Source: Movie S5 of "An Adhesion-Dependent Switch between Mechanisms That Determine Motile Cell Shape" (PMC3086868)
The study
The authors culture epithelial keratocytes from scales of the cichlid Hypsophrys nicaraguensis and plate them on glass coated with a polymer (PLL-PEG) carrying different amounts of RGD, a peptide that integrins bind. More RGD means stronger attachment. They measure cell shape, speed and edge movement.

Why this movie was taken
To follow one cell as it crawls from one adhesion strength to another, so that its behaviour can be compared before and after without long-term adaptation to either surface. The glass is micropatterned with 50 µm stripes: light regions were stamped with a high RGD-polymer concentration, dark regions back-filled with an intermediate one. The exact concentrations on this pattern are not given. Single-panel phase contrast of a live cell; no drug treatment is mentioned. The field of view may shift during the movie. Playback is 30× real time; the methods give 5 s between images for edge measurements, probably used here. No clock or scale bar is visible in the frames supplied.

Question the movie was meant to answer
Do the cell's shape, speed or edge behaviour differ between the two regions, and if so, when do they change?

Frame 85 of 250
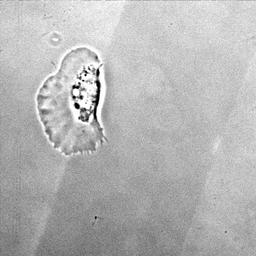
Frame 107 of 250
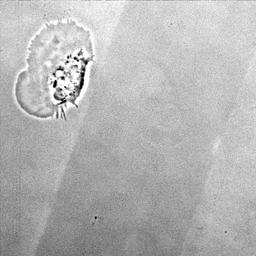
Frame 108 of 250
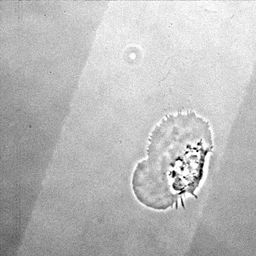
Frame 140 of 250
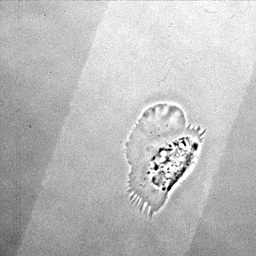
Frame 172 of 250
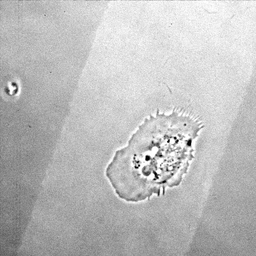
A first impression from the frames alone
Dominant protrusion alternates between the two ends of the cell, like a two-ended oscillator. Seen: the main smooth lobe lies at the upper end (85-100), lower flank (107-121), upper side (129-150), lower side (164-172), upper arm (193-204), lower/middle side (214-236), then upper end (250). Successive dominant lobes swap ends throughout, about every 20-40 frames. The 193 lobe grew as an arm of the previous lobe, so this is an alternation of dominance, not always a new start. Inference: the fan may have split into two competing sectors, which differs from a wave circling in one direction. The notes describe relays but do not test for antiphase.

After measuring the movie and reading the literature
Protrusion waves swap direction, as already plotted
On the sticky stripe this one fish skin cell pushes out bulges that sweep along its front edge alternately up and down, a pattern the paper already plots for the same cell and that a second high-adhesion cell does not follow strictly.

Strict alternation fails in the only other cell available to test it. On uniform high RGD (Movie S3) successive waves reverse direction in 3 of 7 transitions, or 1 of 6 if touching bands are joined. In the cell of this movie they reverse in 5 of 5, but only when a splitting lobe is counted as two waves. Pooled, 8 of 12 is no better than a coin toss (P = 0.19). A rule would need many more cells.

The sighting itself is sound. After three stage jumps are corrected, the edge-velocity map shows bands going up at 80-99, down at 100-117, up at 118-150, down at 159-176, up at 175-198, down at 206-241, and a last one cut off by the end. The two ends were never both strongly active.

The interpretation, an oscillator with two ends, does not hold. The bands drift steadily along the edge. In this cell the automatically detected starts for bands 2-6 lie 0.42-0.73 along the front arc, not at its ends. In S3 some waves start at 0.20-0.33 and sweep most of the front in one direction. The split at 172-198 has one lobe's two edges moving apart. Spacing is irregular, with no autocorrelation peak, though the record is short. The proposed test, a negative correlation between the ends, cannot decide: the smooth fan on the medium stripe gives -0.76. What separates the regimes is how one-sided protrusion is: 0.71 and 0.68 on high RGD, against 0.22, 0.10 and 0.17 in the medium stripe, S1 and S2.

What sets the order is untested. A recovery period after each wave would favour the unused side, but my test was weak. An early effect of the nearby right-hand stripe edge, about 7 px away at frame 108, cannot be excluded; later the outline stays clear of both edges.

The paper already shows the pattern. Figure 3H is the velocity map of this same cell and matches my bands in time and direction, split included. Figure 2C shows a same-direction run followed by opposite slopes, and Figure S2 shows left-right asymmetry swinging in individual high-RGD cells. The passages read report travelling waves with periods of 100-400 s but do not discuss the order of directions. In Dictyostelium, waves on roughly alternating sides are described.

This is a correct sighting of published travelling waves. What remains as new is a count from two cells that supports no rule.

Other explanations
1) Two-ended oscillator. For: r = -0.72, ends never strongly active together. Against: same r in the smooth fan, steady drift along the edge, starts inside the front, no autocorrelation peak, runs in one direction in S3. About 6%.
2) One wave circling one way. Against: both slopes in both cells. Under 2%.
3) Direction random, alternating here by luck. Pooled 8 of 12, P = 0.19. Not excluded; about 45% as the account of the order, and compatible with travelling waves.
4) Stripe edges turn the waves. For: the outline was about 7 px from the right-hand stripe edge at frame 108, so an early influence cannot be excluded. Against: the outline then stays at least 12 px from it and 18 px from the left edge (left fit 33/33 points; right fit only 14/21), and S3 on uniform RGD shows both directions. About 7%.
5) Artefact. Jumps corrected, lobes visible by eye, published map agrees. Under 2%.

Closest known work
Nearest: PMC3086868 (source, opened): same cell and same map, alternation plotted but not described in the passages read. Left as new: only the count of reversals (5 of 5 here; 3 of 7 or 1 of 6 in S3), which supports no rule.
PMC3305346 (opened at passages): Dictyostelium protrusion waves on 'roughly alternating sides', with defects, linked to wave-like or excitable protrusion; different organism, no adhesion step.
PMC6799977 (opened at passages): relaxation-oscillator waves coupled to mechanics give amoeboid, keratocyte-like and oscillatory modes; model plus Dictyostelium.
PMC6705860 and PMC3914813: listings only, not opened.
A later keratocyte paper on adhesion-dependent wave generation, recalled from memory, was not found in the open corpus; untested lead.

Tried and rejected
Anticorrelation of the ends as proof of an oscillator: rejected, the smooth fan gives r = -0.76. Recovery-time test: 55th-62nd percentile with hand-picked starts, one with an arc contaminated to the full circle; no claim rests on it. Start-site analysis was redone with automatic starts. Autocorrelation: no peak. First control segmentation failed at the frame border; redone, but control outlines still include debris, so only the coarse dominance index is used. My earlier statement that lobes die well inside the stripe was replaced by measured distances. Cannot be run here: direction order in many high-RGD cells, which a rule would need.

